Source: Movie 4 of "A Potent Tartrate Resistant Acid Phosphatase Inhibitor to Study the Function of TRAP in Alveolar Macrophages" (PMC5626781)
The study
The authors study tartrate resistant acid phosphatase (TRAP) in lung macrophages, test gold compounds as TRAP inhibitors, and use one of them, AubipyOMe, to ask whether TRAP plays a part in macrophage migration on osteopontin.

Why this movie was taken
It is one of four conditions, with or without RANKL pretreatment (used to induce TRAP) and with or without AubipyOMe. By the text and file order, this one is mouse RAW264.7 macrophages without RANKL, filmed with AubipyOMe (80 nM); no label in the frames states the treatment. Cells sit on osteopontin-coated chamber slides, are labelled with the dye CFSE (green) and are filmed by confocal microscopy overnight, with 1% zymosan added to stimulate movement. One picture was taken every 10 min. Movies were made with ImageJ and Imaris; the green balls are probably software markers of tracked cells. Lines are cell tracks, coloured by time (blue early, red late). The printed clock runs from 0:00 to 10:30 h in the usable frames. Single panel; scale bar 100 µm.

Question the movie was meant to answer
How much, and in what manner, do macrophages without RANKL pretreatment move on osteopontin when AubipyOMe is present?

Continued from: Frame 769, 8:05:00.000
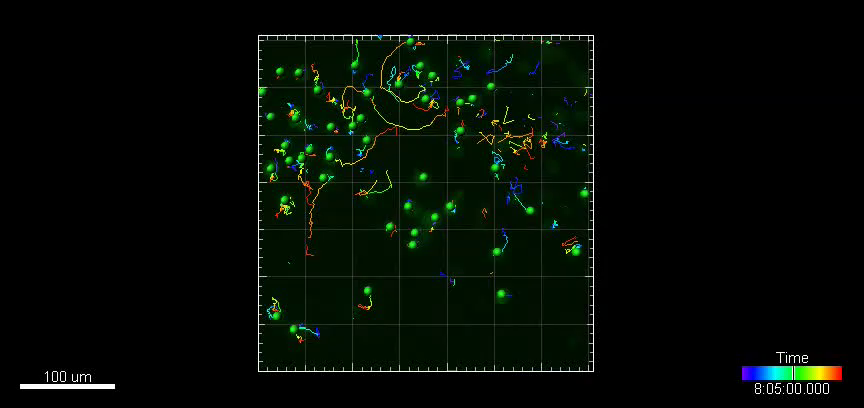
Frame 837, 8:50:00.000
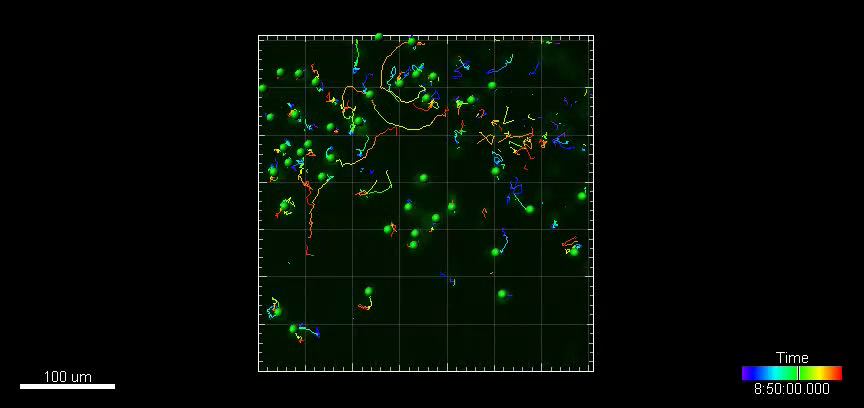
The macrophages remain mostly anchored, but several in the crowded half crawl in this interval, each on its own schedule. The largest shift belongs to a cell near the field's edge, which covers about 9 µm between 8:10 and 8:25, roughly 0.6 µm/min, and about 12 µm by 8:45 before its marker is lost. Another barely moves until about 8:25, then shifts 8–9 µm by 8:45. A third covers about 10 µm the opposite way, spread over 40 minutes. Opposing headings again fit independent adhesion turnover rather than zymosan guidance. The central group holds within about 1–3 µm.

A fourth cell, apparently the one that moved in two bouts up to 8:05, creeps about 6 µm closer to two neighbours by 8:25. It and one neighbour are unmarked by 8:30, while diffuse CFSE spreads beside the remaining cell. Out-of-focus cells gathering or partly lifting would fit; fusion or death cannot be inferred.

The cell placed 23 µm away at 8:00 has since stayed within about 2 µm, further favouring two linked cells. In the emptier area below the crowded half, a macrophage marked from 8:10 to 8:25 stays nearly still on an existing track, so it is probably a resident rather than a recruit.

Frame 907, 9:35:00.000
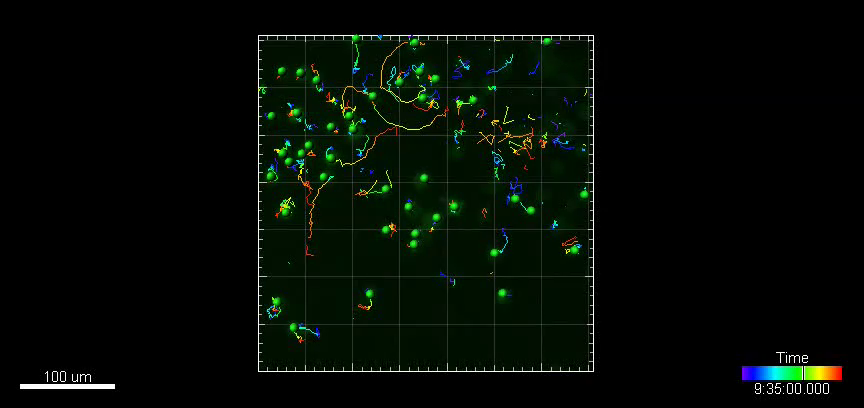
The macrophages remain mostly anchored, but a few now sustain longer crawls. In the emptier area below the crowded half, one is marked by 8:55, perhaps the resident seen there at 8:10–8:25, and advances about 20 µm toward the central group's side, quickening after 9:25 to about 0.8 µm/min. It has probably kept one leading edge for 40 minutes while its osteopontin adhesions release behind; if AubipyOMe is present, persistent crawling survives it. Near the field's edge, the cell lost after 8:45 apparently reappears by 9:00 about 10 µm farther along the same track and creeps on, making about 27 µm since 8:05 if its identity holds. In the sparse corner another creeps about 11 µm. Headings differ and the central group mostly holds within about 3 µm, so zymosan still mobilises no one collectively.

In the crowded half, the cell left beside the diffuse CFSE creeps about 10 µm over the interval. A second marker is present near it from 9:25, about 13 µm away by 9:35. A cell returning to detection fits, and weakens the case for fusion or death there. On the sparser side, a marker appearing on early tracks by 9:20 stays still, probably another resident.

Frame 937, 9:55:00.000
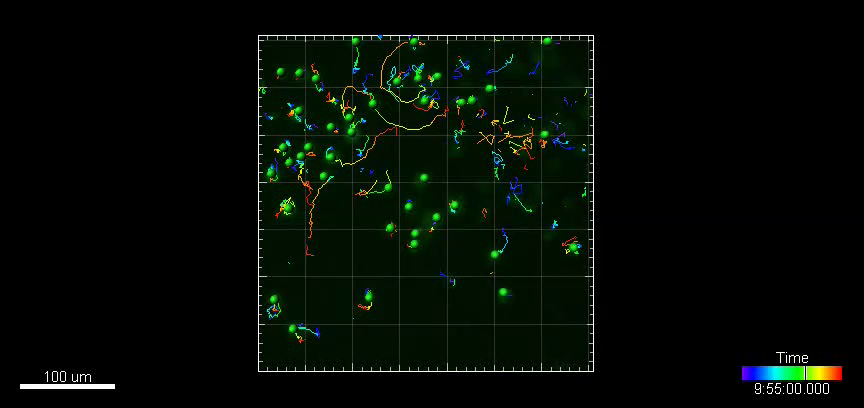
The macrophages remain mostly anchored, and the central group holds within about 1–2 µm. The cell that apparently crawled about 20 µm by 9:35 now shifts only about 3–4 µm. Its polarity probably collapsed or its osteopontin contacts strengthened, so even that more persistent crawl was a bout. In the crowded half, two well-separated cells each creep about 8–9 µm on similar headings, one mostly between 9:35 and 9:50, as if adhesions released briefly. One of these has been marked throughout and has been edging along in small steps since the start. The cells around them do not follow, so zymosan still shows no collective guidance.

On the sparser side, two cells about 21 µm apart are marked together at 9:35, at the two ends of the straight link I questioned at 8:05. This strengthens the case that the "burst" joined two residents. Their markers vanish separately, by 9:45 and 9:55, without travel.

Elsewhere, one macrophage marked from 9:50 lies about 15 µm from a neighbour, and the gap narrows to about 11 µm. Mutual probing or chance would fit. Other new markers appear on or beside older tracks and stay still, again suggesting residents.

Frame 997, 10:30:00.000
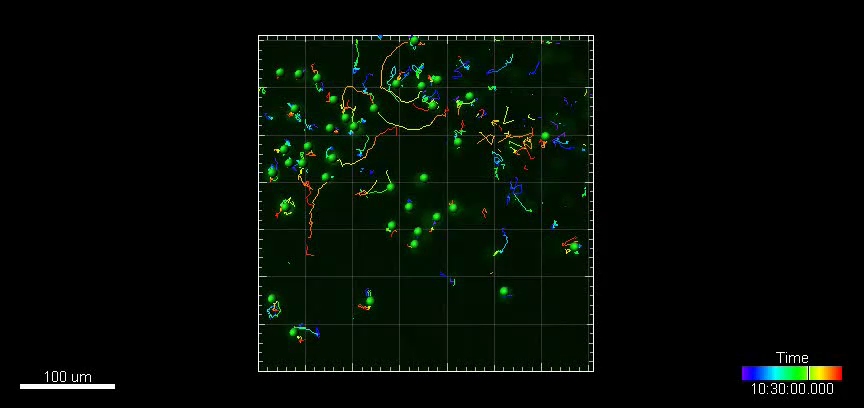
The macrophages remain mostly anchored at ten and a half hours; the central group ends within about 1–4 µm, so zymosan still evokes no collective movement. In the crowded half, one cell crawls about 9–10 µm between 9:55 and 10:20, near 0.4 µm/min, then nearly stops. It has probably held one leading edge until its osteopontin adhesions stopped releasing, another bout like the earlier ones. A second, marked in every interval so far, creeps about 4–5 µm more. It now lies about 35 µm from where it began, the largest net displacement of any cell marked from start to end, built from small steps and long pauses.

Another apparent 8 µm shift there is not migration: a second marker appears close beside a cell by 10:10, and only the second remains at the end. A resident neighbour is likely, though division cannot be excluded. A nearby pair lies about 11–15 µm apart before one loses its marker, so closeness did not become lasting attachment.

Through the usable frames, motility is slow, intermittent and undirected, but not abolished. The slow 35 µm creeper stands where one long arc begins; the rest of that arc and the others are timed later than this clock, so they remain untested, as does AubipyOMe's contribution without the paired control.

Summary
Macrophages crawl by extending actin-rich protrusions, gripping the matrix and releasing adhesions behind. On osteopontin, integrin and CD44 contacts can hold them; from other work, TRAP removes osteopontin's phosphates and supports macrophage migration on it (PMC9779928), though how this changes the grip is unsettled.

Here most cells stayed anchored from 0:00 to 10:30; over any half hour the typical marked cell ended only 1–2 µm away. The central group shows this best: its seven members ended about 1–8 µm from where they began. A minority moved in bouts, at roughly 0.3–1 µm/min, separated by pauses. One advanced about 12 µm between 3:30 and 4:00, one about 16 µm by 6:25, and one about 20 µm by 9:35 before slowing; another covered about 27 µm between 8:05 and 9:35, if its identity held through a gap. One crowded-half cell crept about 35 µm in total over the whole period. Headings differed and some cells retraced their steps, so polarity was probably rebuilt repeatedly, without a shared zymosan cue. Marked cells fell from about fifty to under forty, mostly on the sparser side. Many markers vanished without travel and some returned in place, so changing detection explains part of this loss; detachment or death remains possible.

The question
The movie answers this partly. Macrophages that, by the file order, lacked RANKL and received AubipyOMe moved little: most wandered a few micrometres, while a few crawled about 10–35 µm in slow, intermittent, undirected bouts. The 0:00, 4:05, 7:25 and 10:30 frames show the central group holding; the intervals ending at 4:05, 6:25, 8:50 and 9:35 show the clearest crawling. Motility was therefore low but not abolished. Intermittent markers and doubtful links, such as the 23 µm jump at 8:00, limit measurement, and most of the long late tracks fall outside the usable frames. Rates follow the printed clock, which advances in 5 min steps although pictures were reportedly taken every 10 min; if the clock runs fast, they would halve. Followed the same way, cells in the paper's three companion movies moved somewhat more (median about 2–3 µm per half hour, against 1.5 µm here). That would fit restraint of basal or RANKL-induced motility, but with one field each and no treatment labels, neither AubipyOMe's effect nor TRAP's role can be judged.

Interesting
First, crawling came in bouts with long pauses, as at 4:25–4:40 and 7:25–8:05. Adhesion release may be the limiting step. I am moderately sure of the pattern, less of the cause. Imaging labelled actin and paxillin at one-minute intervals, on osteopontin with and without its phosphates, would test it.

Second, the central group stayed put while cells elsewhere crawled. Local osteopontin density, captured zymosan or differences in cell state could explain this. I am confident of the contrast, unsure of the cause. Labelled osteopontin and fluorescent zymosan, with TRAP staining afterwards, would separate these.

Third, neighbours approached and parted without lasting attachment: one pair closed from about 18 to 10 µm by 3:15, then widened to 15 µm. Contact followed by retraction is possible, but so is chance; confidence is low. Membrane labelling, and comparing pair distances with simulated random walks, would test it.

